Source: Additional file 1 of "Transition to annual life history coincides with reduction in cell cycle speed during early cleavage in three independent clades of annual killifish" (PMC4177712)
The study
The authors use time-lapse microscopy to measure the timing of early cell divisions in embryos of annual killifish, which live in temporary ponds and have eggs that survive the dry season in diapause, and of non-annual relatives from Africa and South America. They also examine the cell cycle in one annual species with fluorescent reporters.

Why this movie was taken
It is a general view of early development in the annual species Nothobranchius furzeri. One embryo is shown in bright field, with no fluorescent marker; no treatment is described. The animal pole is at the top, above the yolk. The paper's bright-field series were taken on a stereomicroscope at 26°C, one image every 2 to 5 min depending on species. Printed labels give the day, a clock (apparently hours:minutes) and the stage name; the clock runs from Day 1, 02:29 to Day 4, 13:49. No scale bar is visible in the frames supplied.

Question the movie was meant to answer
How do the cells of this embryo divide, move and become arranged over the first days of development, and when do changes occur?

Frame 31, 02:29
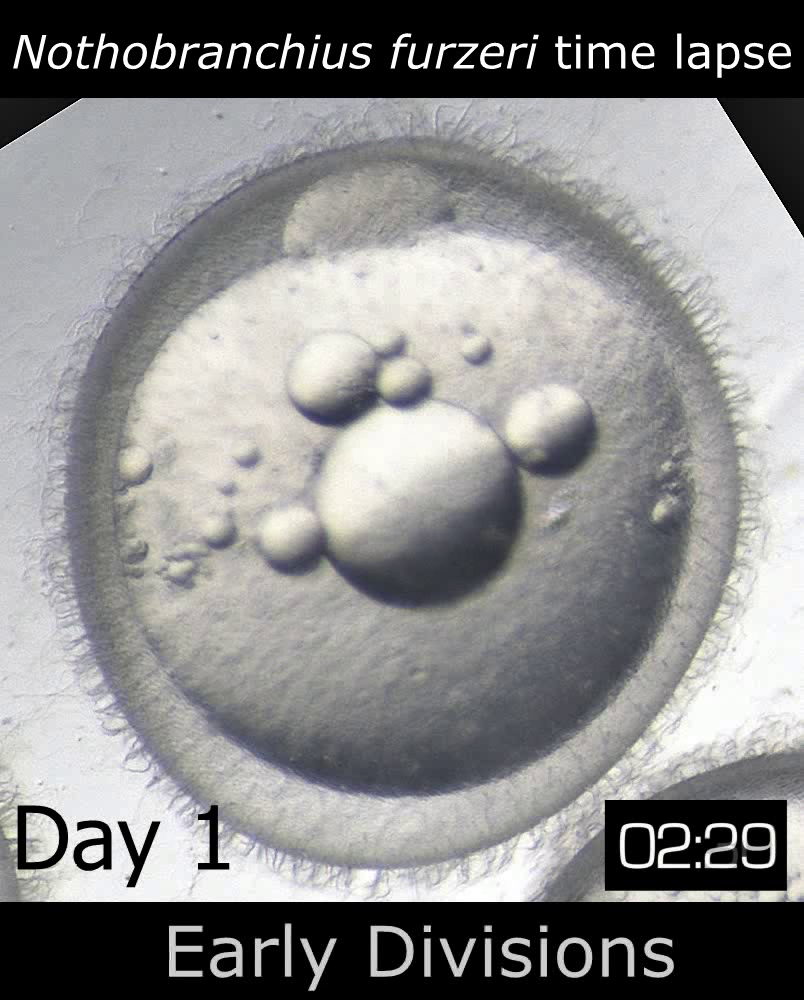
This is a killifish egg at the very start of development, with its living cytoplasm gathered into a blastodisc, a smooth dome at the animal pole on a single large yolk. No furrow crosses the dome, so it is probably still one cell, although a furrow lying in the plane of view could be missed. Lipid droplets, one much larger than the rest, are an energy store within the yolk cell. A fluid-filled perivitelline space separates the egg from its chorion, the thick coat whose hair-like filaments probably help it hold to substrate; the wide space suggests the egg has been activated.

In teleosts generally, cleavage is partial: the blastodisc divides while the yolk stays whole, driven at first by maternal proteins and RNAs in fast cycles with little or no growth. Later, cycles lengthen, and an enveloping layer, a yolk syncytial layer and deep cells separate. Enveloping layer and syncytium then spread over the yolk by epiboly. In annual killifish, deep cells are known to disperse singly over the yolk and reaggregate later to form the embryonic axis, so epiboly is uncoupled from axis formation.

The movie can therefore test when division slows and when cells begin moving; none of that has started visibly here.

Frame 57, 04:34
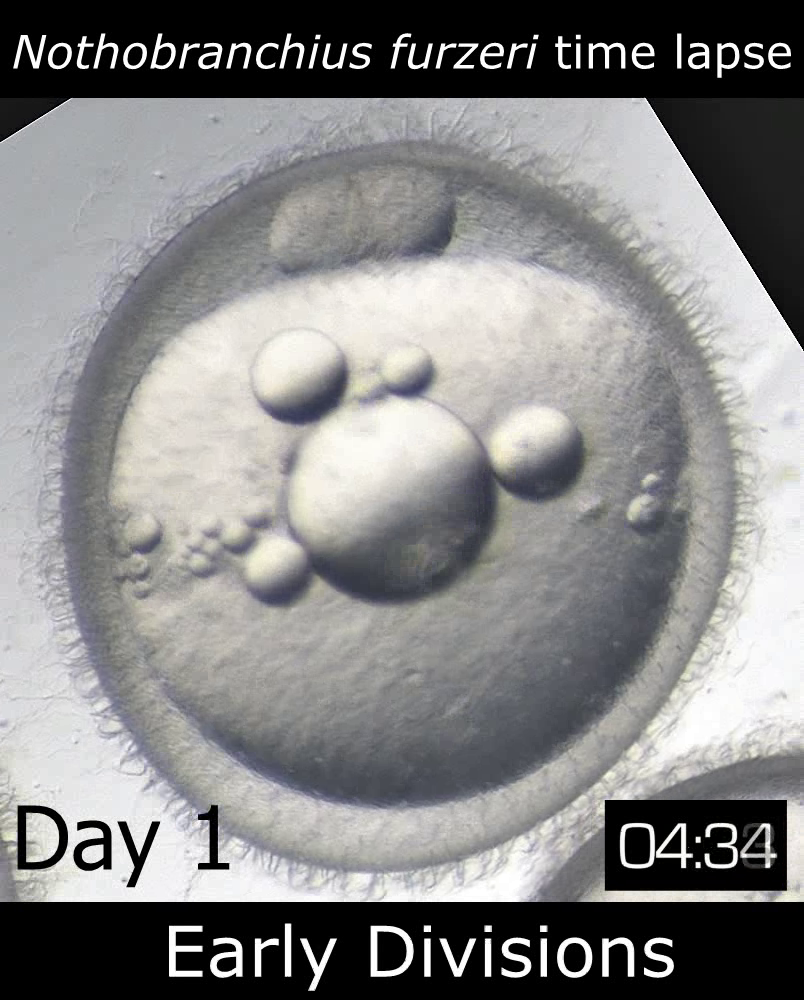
The embryo has made its first cleavage. The blastodisc was still one smooth dome at 02:59, but by 03:24 it had become two rounded blastomeres of similar size with a deep cleft between them, which supports the earlier one-cell reading. A contractile actomyosin ring, positioned by the mitotic spindle, probably drove the furrow. It cut only the blastodisc and left the yolk whole, as expected for partial cleavage.

By 03:49 the two cells were pressing together, and at 04:34 they meet along a broad, flattened face. Cortical tension probably relaxes after cytokinesis while adhesion, likely through maternal cadherins, widens the contact. A second cleavage at right angles could place daughters behind those in view, so four cells cannot be excluded and cycle length cannot be read here.

In the yolk, a small lipid droplet moved up to a larger one and then disappeared, probably by fusing with it; other small droplets clustered.

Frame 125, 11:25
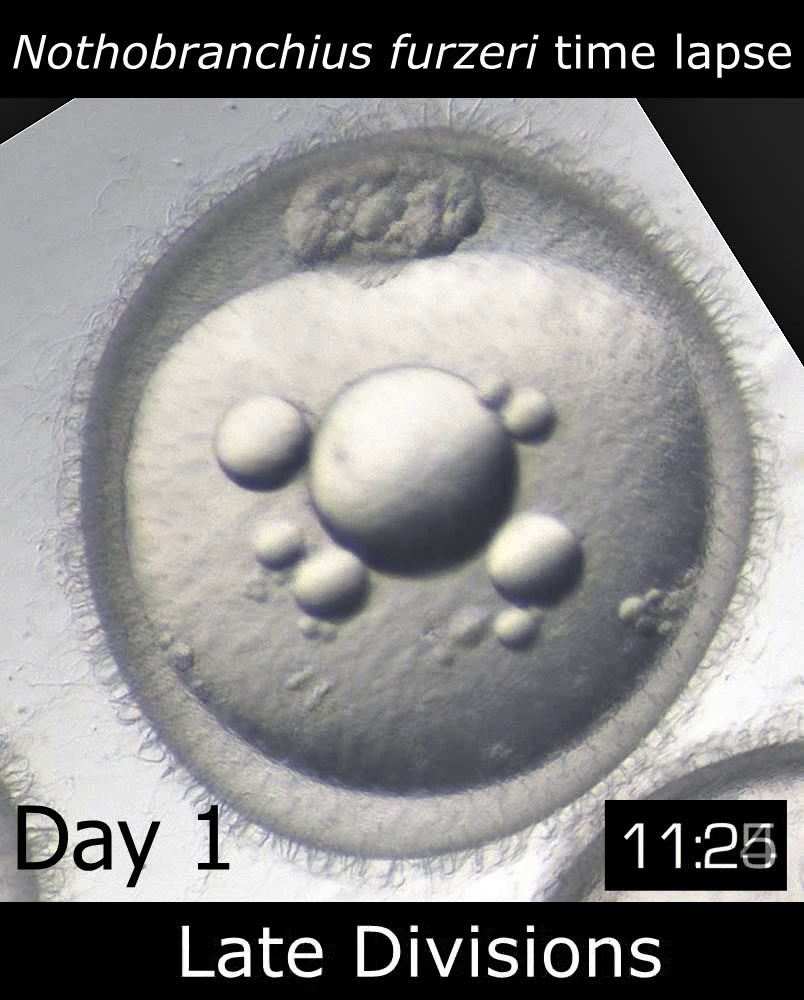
The embryo is cleaving in slow, regular rounds with no obvious growth, so two broad blastomeres become a compact blastoderm of many small cells on an undivided yolk. Grooves appear across the cap by 06:49. The relief is low and fine at 08:24, lobed at 09:34, finer at 10:00, lobed again around 11:00 and finer at 11:25. This probably reflects cells pressing together and then standing out as smaller daughters. The study's comparison movie, which shows this same embryo, labels 4, 8, 16 and 32 cells near 05:10, 07:00, 08:45 and 10:40, so a cycle lasts about 1.8 hours.

The yolk surface under the cells rises slightly near 06:24, 08:24 and 10:00, at a similar interval, and puckers or notches at some of these times. Cortical contraction coupled to the cell cycle could do this.

The pace is slow: in the same comparison, a non-annual Aphyosemion passes the same cell numbers about every 33 minutes, and early cycles of almost 2 hours are reported for annual killifish (PMC6842169). Maternal stores probably drive these divisions; bright field cannot show zygotic transcription.

Small lipid droplets regroup into fewer, larger ones, probably through fusion.

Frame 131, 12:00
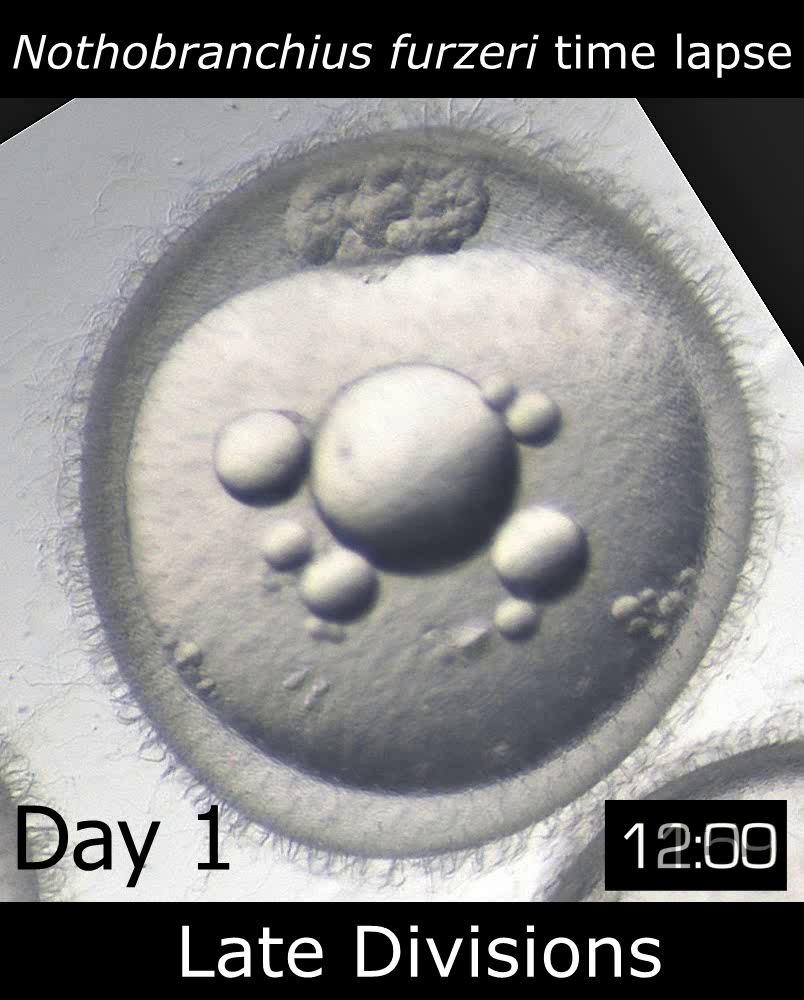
The blastoderm is still in its cleavage phase, and its cells are changing shape and contact without leaving the animal pole. The separate small bumps seen at 11:25 and 11:34 become less distinct by 11:49, and by 12:00 the surface shows broader lobes divided by deep grooves. Cells do not normally fuse at this stage, so each lobe is probably several blastomeres pressed together after rounding up to divide. This fits the earlier idea of alternating rounding and flattening, with many cells changing within about half an hour and so perhaps still loosely in step. Single furrows cannot be followed, however, and a small shift of the cell mass or of focus could also coarsen the relief.

The mass keeps nearly the same size and footprint, so neither growth nor spreading over the yolk is evident. The notch beneath it becomes shallower, as expected if a local contraction of the yolk cortex is relaxing, though slight turning of the egg could contribute.

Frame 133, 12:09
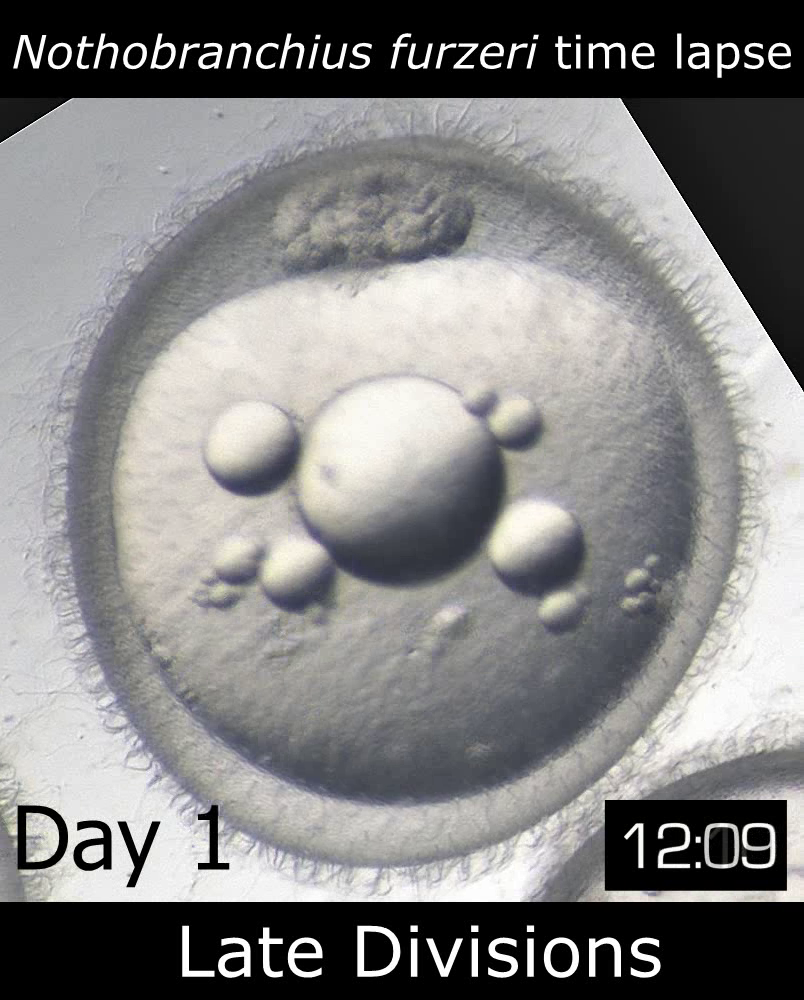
The embryo shows no new event here. The picture at 12:09 is the one already shown at 09:59, moved slightly in the frame: the blastomeres, the yolk surface and every lipid droplet match it. The movie has jumped back two hours while its clock ran on.

The small rounded bumps, the smoother yolk surface and the droplets lying closer in are therefore the earlier state of this blastoderm, not changes made in nine minutes. No broad lobe has split into small cells, no cortical contraction has relaxed and no cytoplasmic flow has carried the droplets inward. This image gives no evidence for or against a mitotic cycle beyond what the first showing gave. What stands is the state reached at 12:00: a compact cap of cleaving cells at the animal pole, with no dispersal and no epiboly.

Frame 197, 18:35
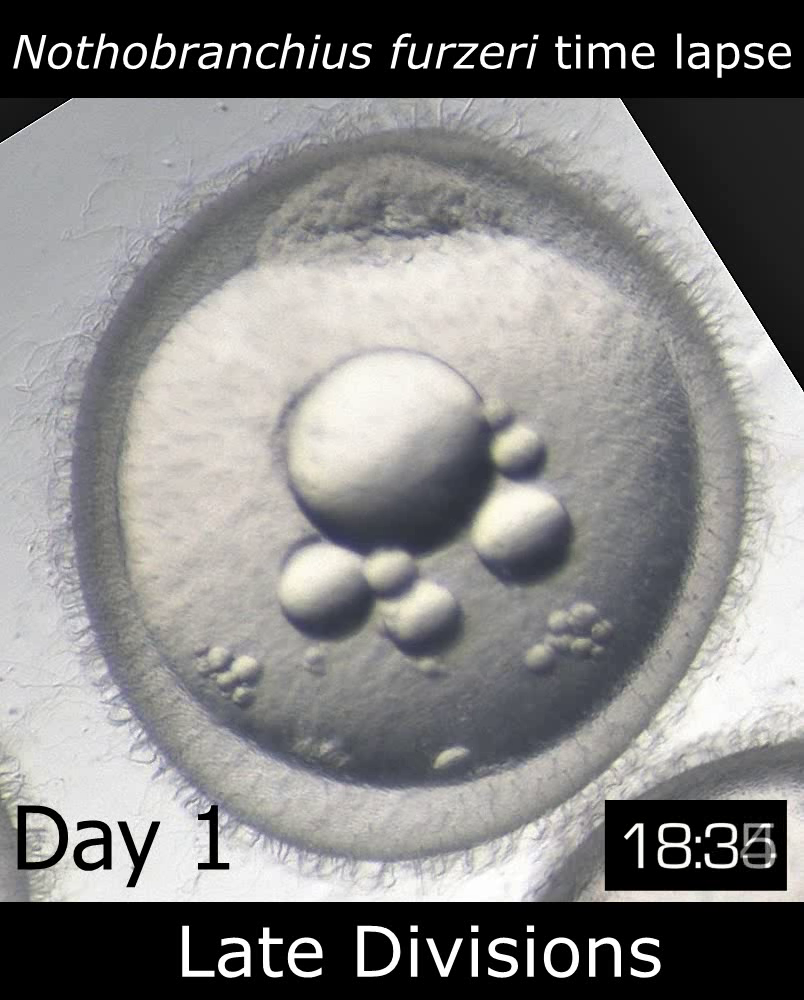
The blastoderm is still dividing, and its cells are beginning to form a lower, broader cap. Until 14:09 the movie repeats the images of 10:00 to 12:00, so the new development here lasts about four and a half hours and the clock probably runs some two hours ahead of the embryo from now on.

In the new images the lobes are still distinct at 14:24, the relief is finer by 16:34, and it is finely granular at 18:35, as continued cleavage without growth would produce. The cap spreads after about 15:25 and its steep sides become tapered flanks, probably because smaller blastomeres adhere more closely and settle onto the yolk. The less pronounced lobes would fit divisions falling out of step; in the study's fluorescent cell-cycle movie asynchrony begins after the 32-cell stage, but bright field cannot show it here.

No cells leave the cap singly and no epibolic margin advances. Part of the widening may be rotation, because a yolk surface patch moves steadily toward the vegetal pole.

The yolk notch is marked around 15:25 and then fades, fitting another episodic cortical contraction. One small lipid droplet beside a larger one disappears soon after, probably by fusion.

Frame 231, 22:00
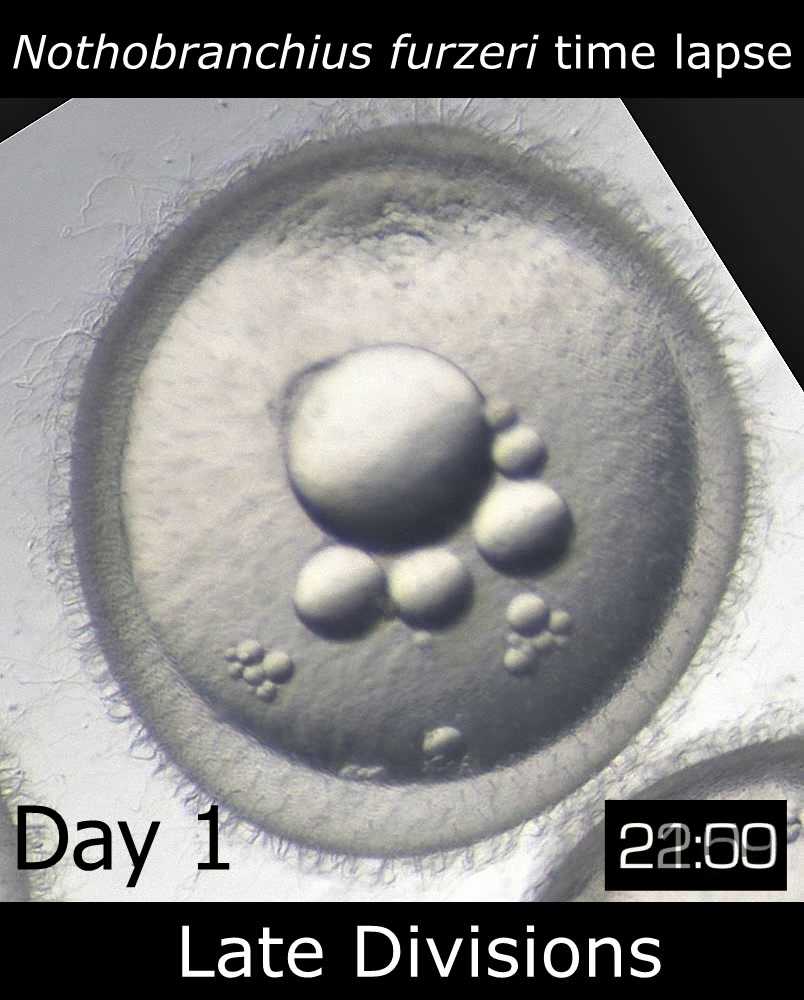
The blastoderm is settling into a flatter cap that follows the yolk's curve. At 19:09 it was still a raised dome with a distinct shoulder. From about 20:09 its crown sinks and its flanks taper, and by 22:00 the shoulder is almost gone and small rounded cells are visible along its lower edge over the yolk. This continues the earlier lowering, probably through tighter adhesion to neighbouring cells and yolk, perhaps with an enveloping layer starting to tense the surface. Neither that layer nor a yolk syncytium can be resolved, and slight tilting could also bring the lower edge into view. No cells disperse singly, and individual divisions cannot be followed.

In the yolk, small lipid droplets probably fuse: one cluster has fewer, larger droplets by 21:00, and a droplet wedged between two larger ones vanishes between 21:24 and 22:00 as its neighbour rounds up closer to the other. Clusters on opposite sides both drift inward, which favours buoyancy or cytoplasmic flow over simple rolling of the yolk.

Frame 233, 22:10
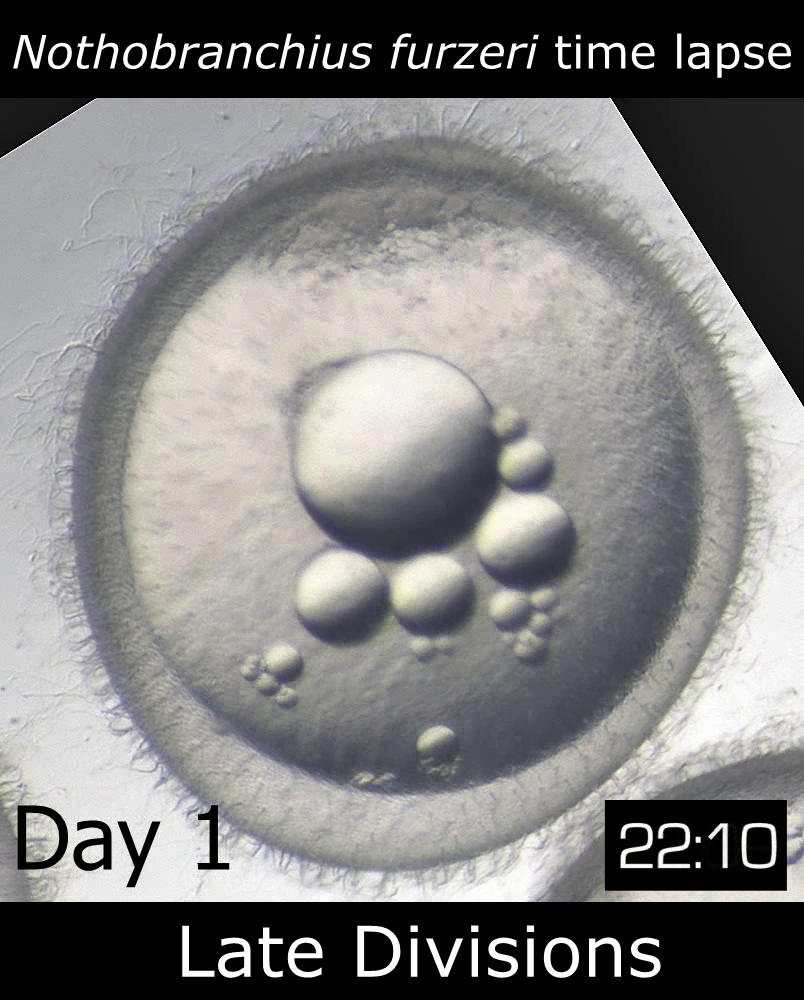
The blastoderm is still a low, adherent cap in late cleavage, but the recording seems to break here, so more than ten minutes may have passed. The whole egg shifts in the frame, the cellular texture changes more than at neighbouring steps, and one lipid cluster moves about five times farther relative to the largest droplet than in the ten-minute steps before and after.

The cap's lower edge looks a little flatter and more continuous, and the rounded cells seen there at 22:00 are less distinct. Blastomeres pressing together or settling onto the yolk would produce this, but slight tilting or refocusing could too. No advancing margin or isolated cells appear beside the cap, so neither epiboly nor dispersion is evident, and individual divisions cannot be resolved.

In the yolk cell, small clusters on both sides and a droplet nearer the vegetal pole have all moved toward the large central droplets. This convergence favours buoyancy or cytoplasmic flow over simple rolling. One cluster now has fewer droplets and a larger leading one, so some probably fused.

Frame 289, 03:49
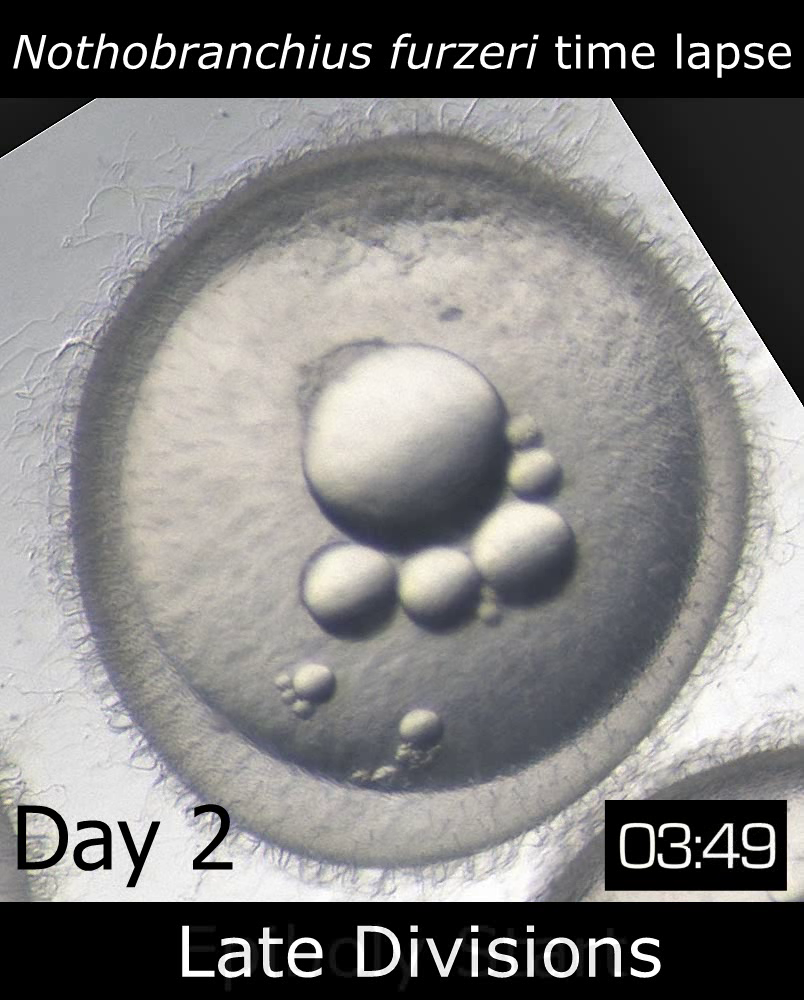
The blastoderm is nearing the switch from cleavage to epiboly. Over about five and a half hours its cap thins and lies closer to the yolk curve, while fine cellular relief becomes more visible along its flanks. Blastomeres shrinking by division and packing more tightly would produce this, probably alongside an enveloping layer and yolk syncytium that bright field does not resolve. The incoming stage label, faintly visible at 03:49, places the start of epiboly here, but no sharp margin has yet travelled down the yolk, and slight tilting could explain part of the flattening.

A small dark patch appears on or near the yolk surface above the largest lipid droplet by 02:59 and is more compact at 03:49. It could be a local cortical contraction, debris or displaced cells, so it is not evidence of dispersion.

Lipid coalescence is clearer: the small-droplet cluster beside two larger droplets dwindles from about five to one or two, probably by fusing together and then into its neighbours, one of which looks slightly larger.

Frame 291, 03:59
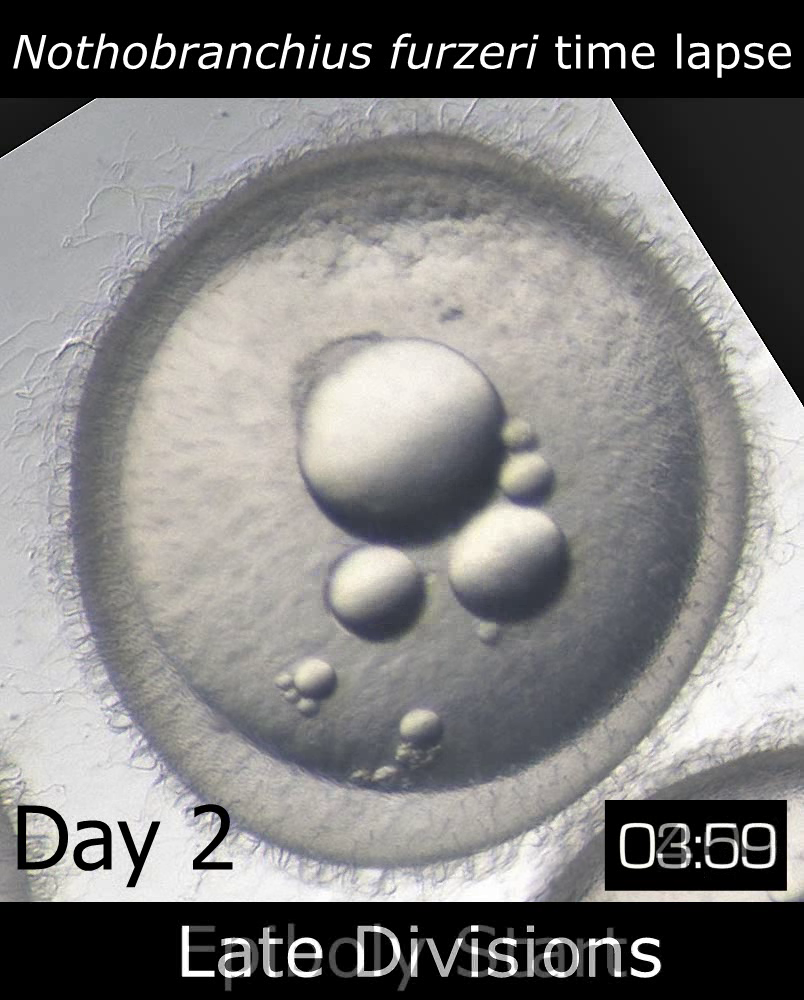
The yolk cell's lipid store coalesces further while the blastoderm changes little. The middle of the three medium droplets below the largest one is gone by 03:59. Its neighbour on one side has widened by about 14%, close to the 15% that their combined volumes predict, and has shifted toward the vacated place. The neighbour on the other side keeps its size and moves into the gap. This is the clearest support so far for fusion rather than droplets drifting out of view. Probably the thin cytoplasmic film between them drained, their phospholipid monolayers joined, and surface tension rounded the product within these ten minutes. Fusion conserves the lipid, so this alone is no sign that the embryo is consuming it.

The cells stay at the animal pole, slightly more distinct along the cap's lower edge, perhaps through focus. The dark patch on the yolk barely moves. The fading-in stage label announces epiboly, but no advancing margin or dispersing cells are visible yet.

